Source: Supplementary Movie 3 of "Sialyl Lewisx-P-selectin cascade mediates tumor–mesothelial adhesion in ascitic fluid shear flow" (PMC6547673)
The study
The authors ask how ovarian cancer cells interact with the lining of the peritoneal cavity while exposed to the weak shear forces of flowing ascitic fluid. They perfuse tumor spheroids through microfluidic channels coated either with human peritoneal mesothelial cells or with purified proteins, including selectins fused to an antibody Fc part, and track how the spheroids move.

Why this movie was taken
It is one of a pair using tumor spheroids from the ascites of one patient with ovarian cancer. Here the channel surface carries Fc alone, the control protein; the companion movie uses P-selectin-Fc with the same patient's sample. There is no mesothelial cell layer in this channel. Spheroids are labeled with the dye CMFDA CellTracker (green) and perfused at a shear stress of 0.05 dynes per square cm. Fluorescence microscopy with a 4x objective, single panel, one image per second, clock printed from 0 to 29 s. Scale bar 100 µm.

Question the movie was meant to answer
How do patient-derived tumor spheroids behave under flow over a surface coated with Fc alone?

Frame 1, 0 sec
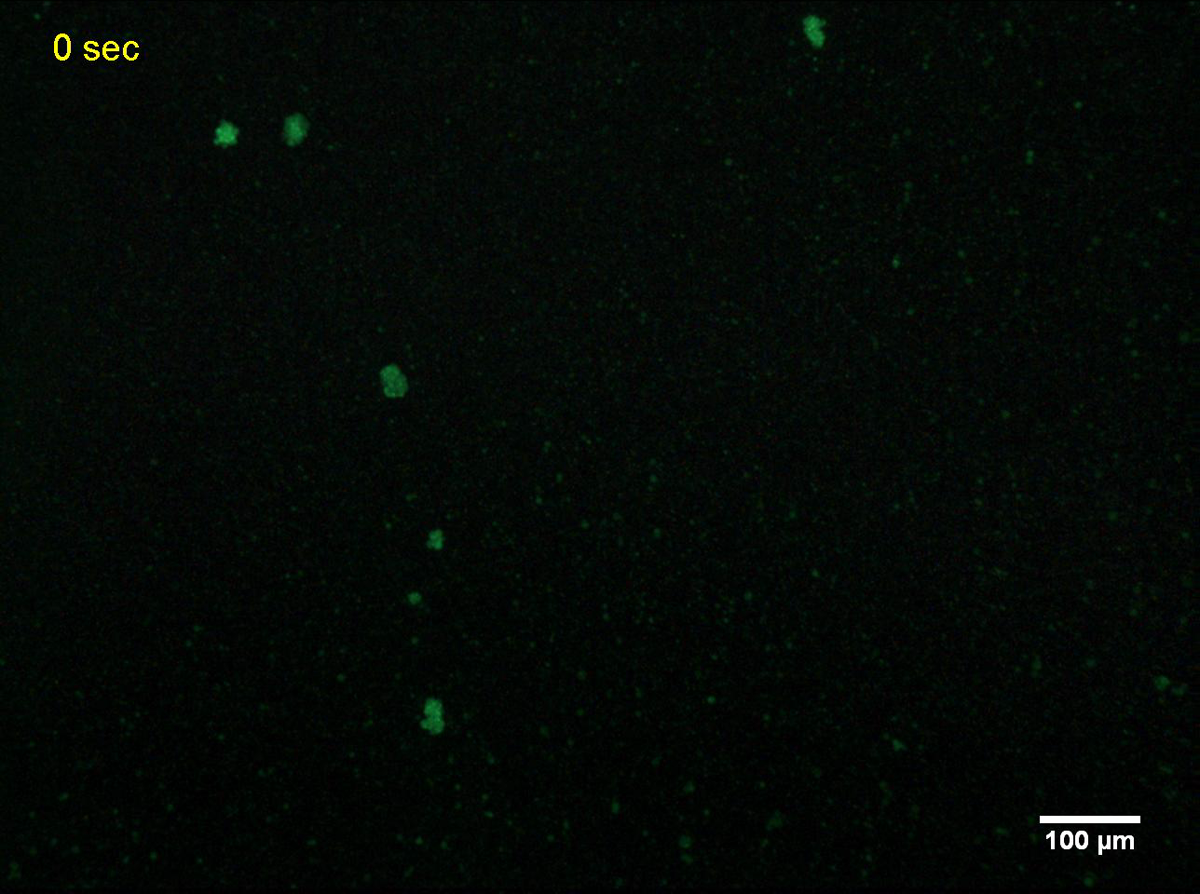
Ovarian tumor cells shed into ascites survive as small clusters, or spheroids, which slow peritoneal fluid carries past the mesothelial lining, where they can seed metastases. To settle there, a spheroid must form bonds quickly enough to resist the drag of the fluid. Selectins suit that task: in leukocytes and other carcinoma cells, their lectin domains bind sialylated, fucosylated glycans with fast on and off rates, so cells tether and roll. This channel has no mesothelium and no selectin, only the Fc tail, so it tests whether the patient's spheroids are held by Fc, nonspecific stickiness or settling alone.

At 0 s, seven labeled bodies are scattered well apart. The larger ones are lumpy and about 25–35 µm across, probably a handful of cells each, while the smallest may be a single cell. Their retained CMFDA, which esterases and glutathione trap inside cells, suggests largely intact membranes. The many faint specks are probably debris, small fragments or out-of-focus material.

One frame cannot separate adhesion from transit. At 0.05 dyn/cm², I estimate that an unbound spheroid this size near the floor would travel some tens of micrometers per second, whereas selectin-type tethering would make it slow, pause or roll.

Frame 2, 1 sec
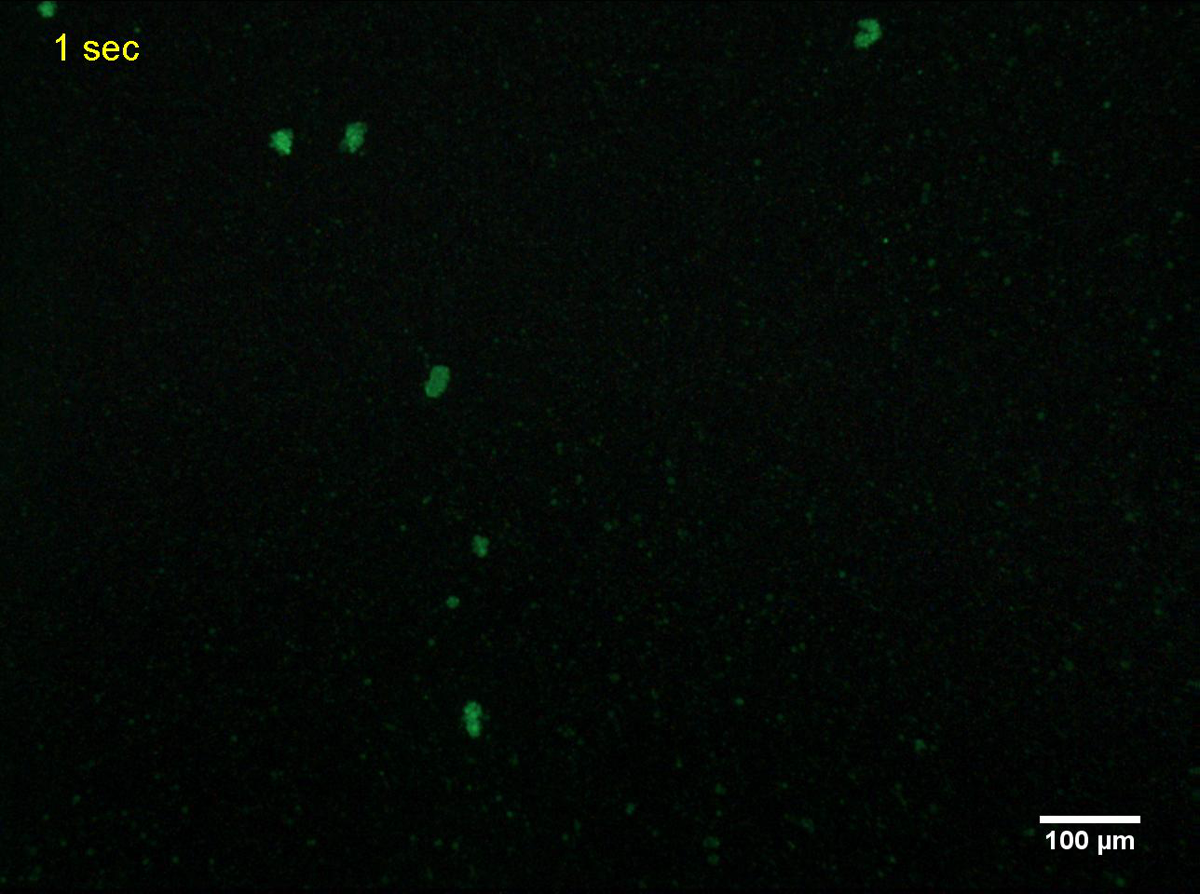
The spheroids are being carried along by the flow, with no sign that the Fc surface holds them. Between 0 and 1 s all seven move downstream together, by roughly 40–60 µm, and another labeled cluster enters from upstream. Most of the fainter specks advance too, by about 17–27 µm, so much of that material is also suspended in the flow. At least two faint specks stay in place, so a little labeled debris probably does stick to the floor.

These speeds fit my estimate for unbound clusters: in a water-like medium, this stress gives a shear rate near 5 per second, enough to push a body of this size along the floor at tens of micrometers per second. Differences in speed probably reflect height above the floor as well as size. The central cluster also changes from a rounded to a tilted, elongated outline, probably because shear turns an irregular, intact cluster. Turning alone does not indicate adhesive rolling. One interval could still miss pauses shorter than a second.

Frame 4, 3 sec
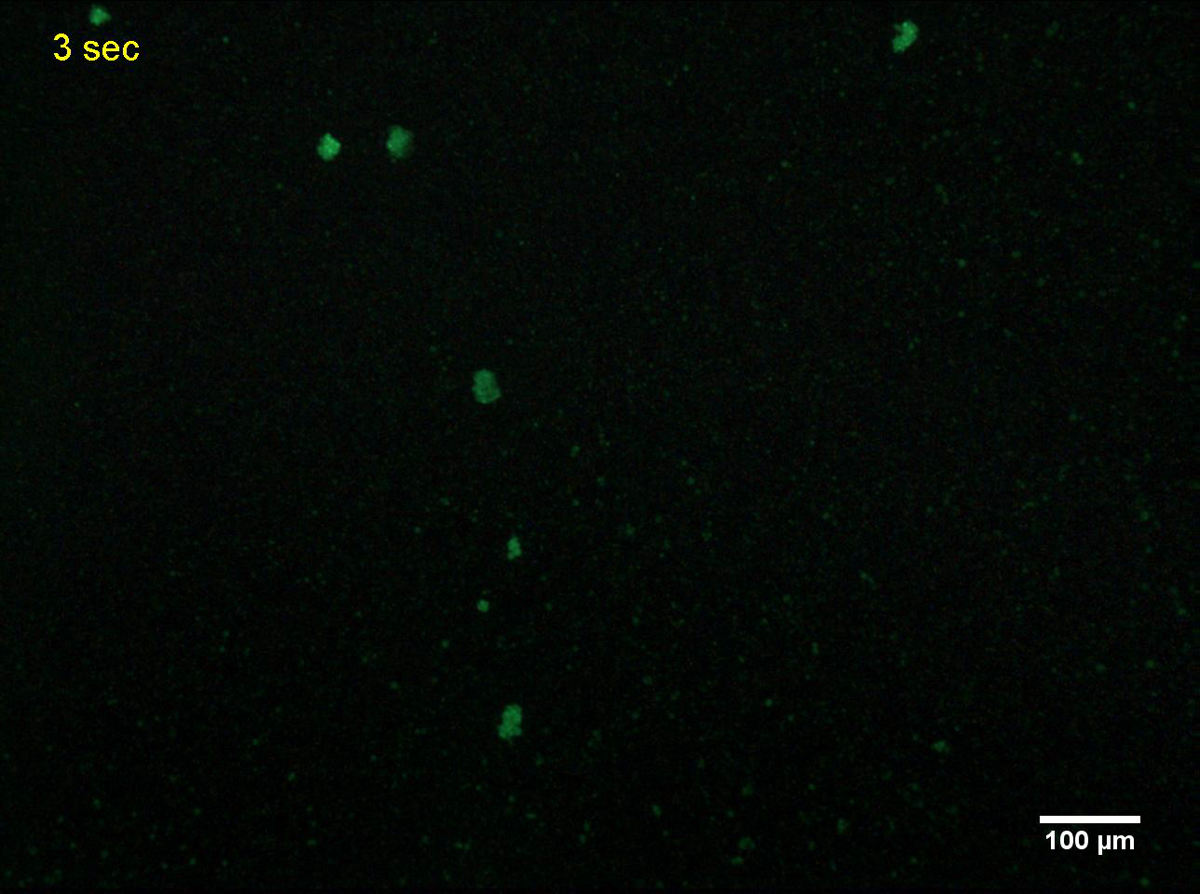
Flow keeps carrying every spheroid downstream, and none is caught by the Fc surface. All eight move in both seconds. The larger clusters average about 18–24 µm/s and the two smallest about 15–17 µm/s, probably because larger bodies extend into faster fluid farther from the floor. Size is not the whole story, since the recently arrived, fairly small cluster is the fastest at about 26 µm/s.

All of them travel more slowly than at 0–1 s, most at roughly 35–50% of that rate, and trackable fainter specks slow too, to about 10 µm/s. Bonds should form at different moments and stop individual spheroids, so this shared slowing points to a change in perfusion or uneven frame timing. The earlier 40–60 µm/s therefore cannot be taken as the steady unbound speed. The lower speeds do not by themselves show tethering, although weak, brief contact with the surface remains possible.

The central spheroid swings upright and then presents a broader, rounder face while staying intact, consistent with shear tumbling a cohesive cluster. The neighboring upstream pair keeps its spacing, so neither lags as a tethered spheroid would.

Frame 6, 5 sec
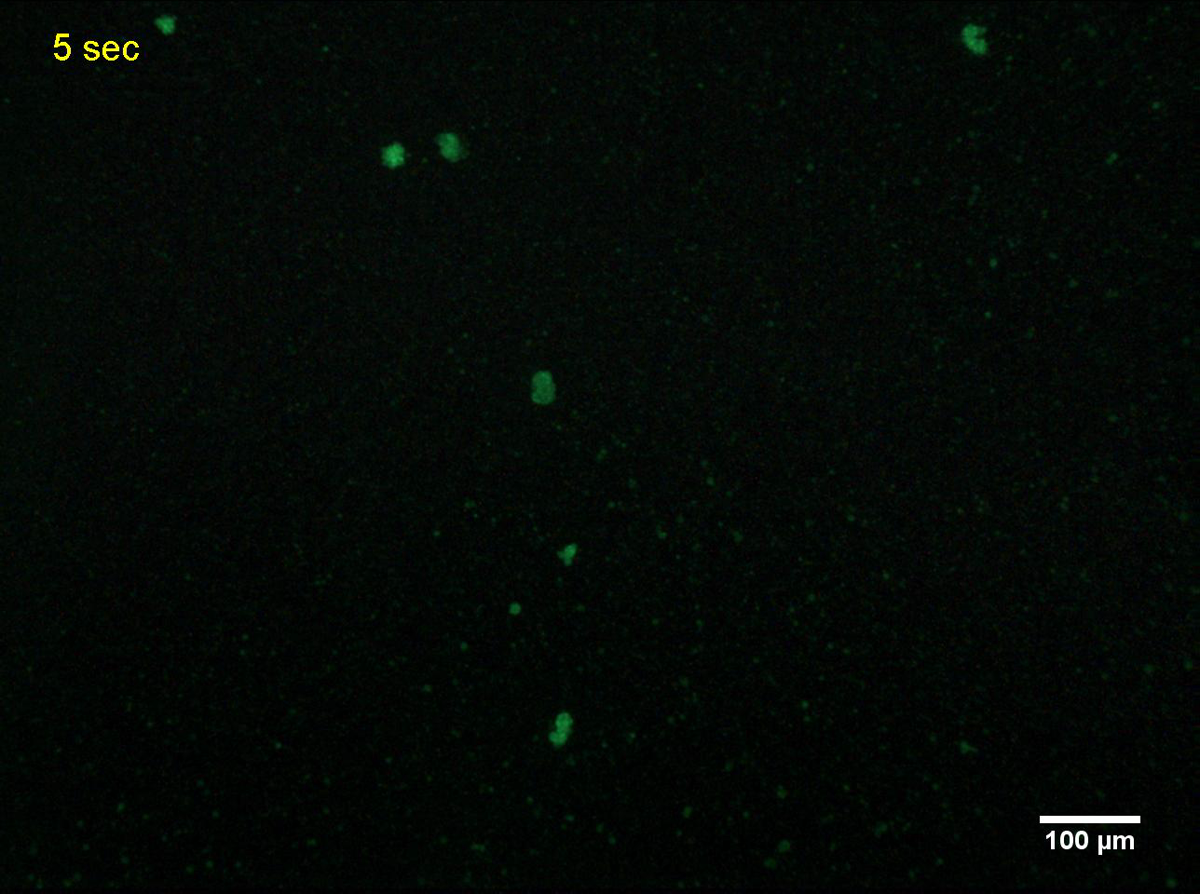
The Fc surface still holds none of the patient's spheroids: all eight keep moving downstream, and they speed up together. From 3 to 4 s most cover about 14–27 µm, then 33–48 µm in the next second; the smallest body goes from about 11 to 21 µm, and trackable faint specks also roughly double their rate. Independent bond ruptures would not release everything at once, so perfusion is probably pulsing, or the frames are unevenly spaced. Speed relative to neighbors is therefore the better test for adhesion.

By that test, one spheroid lags slightly: the downstream member of the upper pair goes slower than its smaller neighbor, and their gap shrinks from about 70 to 57 µm. It also accelerates and never stops, so a different height in the flow is likelier than capture, though brief contact is possible. The fastest body, at about 48 µm/s, is the fairly small cluster that entered at 1 s, which weakens my earlier size explanation for speed. Several lumpy clusters change orientation without shedding visible cells, so their cell–cell junctions appear to withstand this shear.

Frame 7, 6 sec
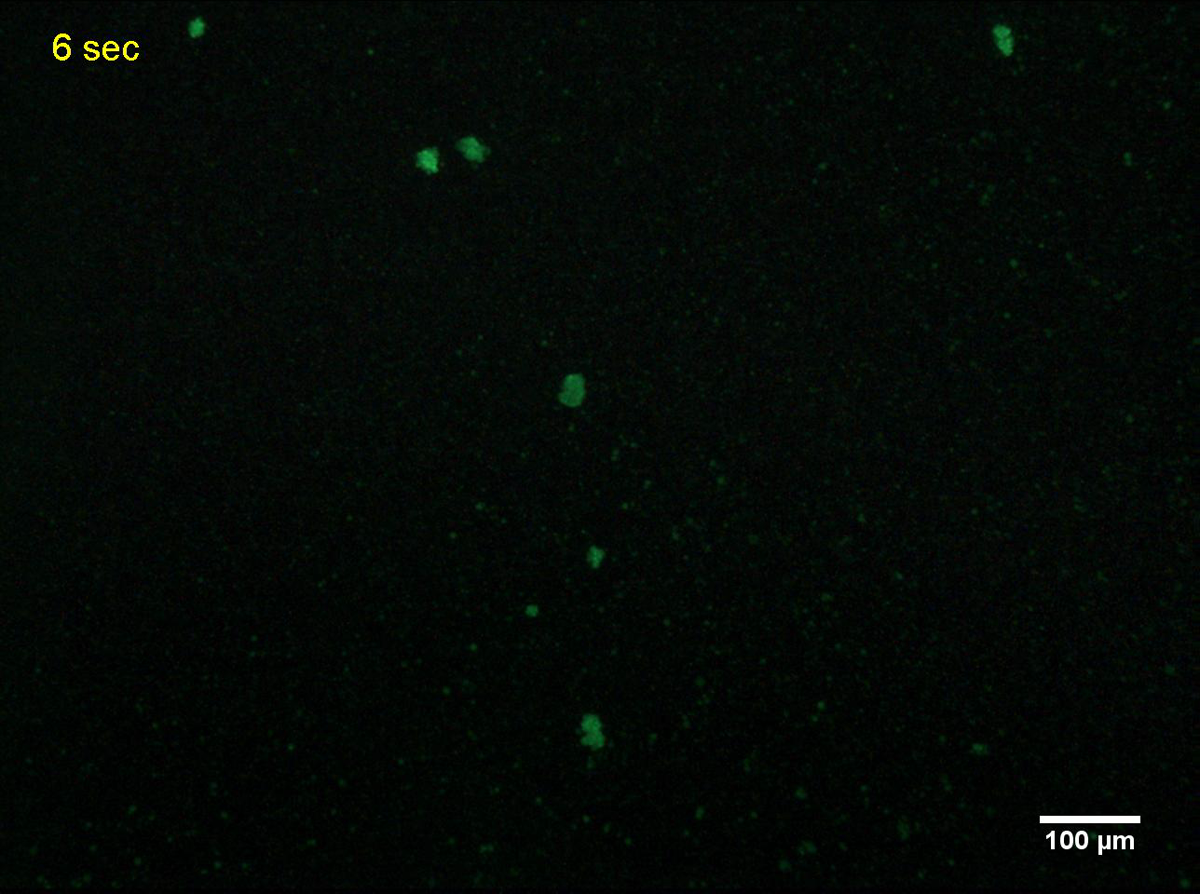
The patient's spheroids keep passing over the Fc surface without arrest. Six of the eight travel about 27–35 µm in this second, the smallest body about 17 µm, and trackable specks about 12–17 µm. Most slow somewhat from the previous second but stay faster than at 3–4 s, which again fits uneven perfusion or frame timing better than bonds forming.

The one local exception persists: the downstream member of the upper pair covers only about 21 µm while its neighbor covers about 35 µm, narrowing their gap to roughly 46 µm. This repeated lag makes a measurement error less likely. The spheroid probably rides in a slower layer nearer the floor, although weak, intermittent contact could also cost it speed. It never pauses at this sampling rate, so Fc is not visibly capturing it.

Its outline tilts as it moves, and the central and lower clusters also turn without breaking up, consistent with shear rotating cohesive clusters.

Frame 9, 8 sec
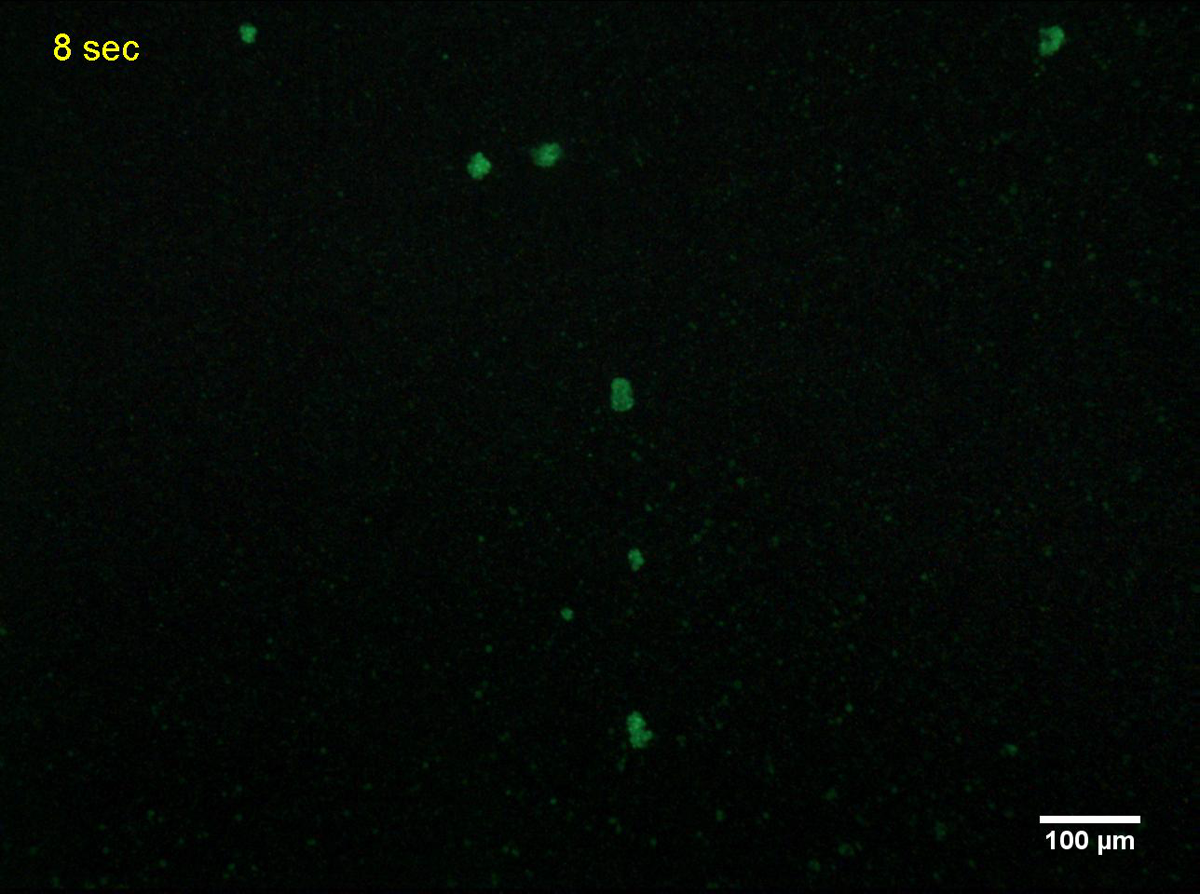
The Fc surface still arrests none of the patient's spheroids, but two of them now change speed on their own. The downstream member of the upper pair, which had lagged, goes from about 29 to 46 µm/s while its neighbor goes only from about 24 to 27. Their gap reopens from roughly 45 to nearly 70 µm, so my earlier idea of a steady ride in a slower layer no longer fits.

Its outline swings from one diagonal to the other as it pulls ahead. Probably this irregular cluster tumbles close to the floor, slowing as a lobe nears the surface and speeding up as it swings into faster fluid. Release from a weak, nonspecific contact could look similar. The leading spheroid does the opposite, slowing from about 30 to 17 µm/s while turning, without stopping.

The other five bodies hold or gain slightly, at about 16–27 µm/s, so shared perfusion changes cannot explain these two. All eight stay intact.

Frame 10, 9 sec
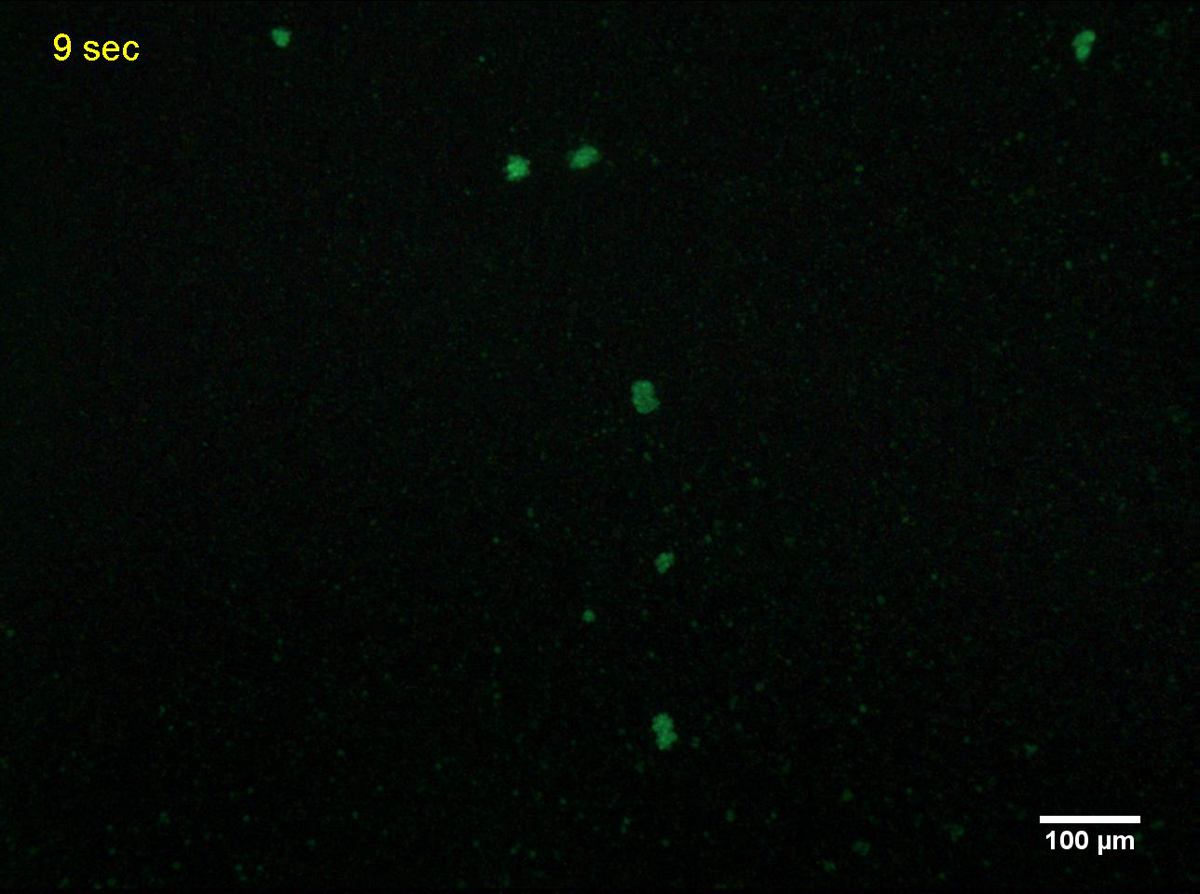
The leading spheroid regains its speed, so its earlier slowing was transient and did not progress to capture by Fc. It goes from about 17 to 32 µm/s as its compact, lobed outline becomes longer and tilted. Probably this irregular cluster tumbled through slower fluid near the floor, although brief nonspecific contact followed by release could look similar.

The upper pair now travels almost together, at about 36–38 µm/s, holding a gap near 65–70 µm, so the downstream member's surge has ended without it being held back again. The other spheroids cover about 21–33 µm. The large central cluster is slower than the much smaller one beside it, about 23 versus 29 µm/s, which again suggests that height above the floor matters as well as size.

The central cluster shows a new side lobe and its smaller neighbor swings to another diagonal, yet all eight remain intact. None arrests, though one-second sampling could miss very brief tethers.

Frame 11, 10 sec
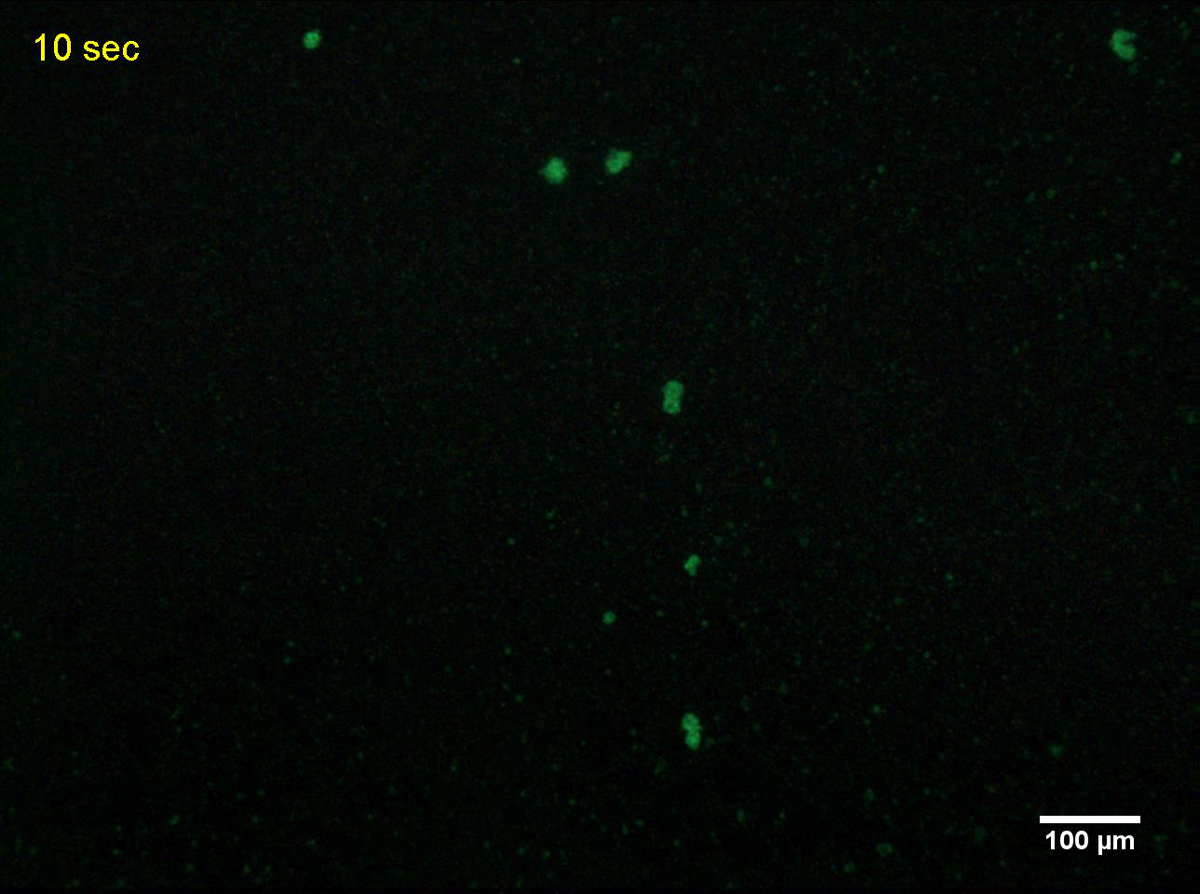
The flow keeps carrying all eight spheroids over the Fc surface without arrest. The larger clusters cover about 27–39 µm in this second and the smallest body about 20 µm. The leading spheroid, which had slowed briefly around 8 s, is now among the fastest at about 39 µm/s, so that slowing led to no lasting hold. The upper pair advances about 34 and 38 µm, so its gap closes only slightly, to about 62 µm.

The central cluster shows how these bodies probably turn: it narrows along the flow into a waisted, two-lobed outline while keeping its length across the flow. Shear would do this by rolling the cluster about an axis across the stream, which needs no bonds to the floor. It now matches its much smaller neighbor at about 27–28 µm/s, so the speed difference I attributed partly to height did not last and may reflect orientation.

The leading spheroid, a curved, C-like cluster, turns its notch from the upstream side, where it lay at 8 s, to the downstream side. Seeing the same shape nearly mirrored fits roughly half a turn about the same kind of cross-stream axis. No cells visibly detach.

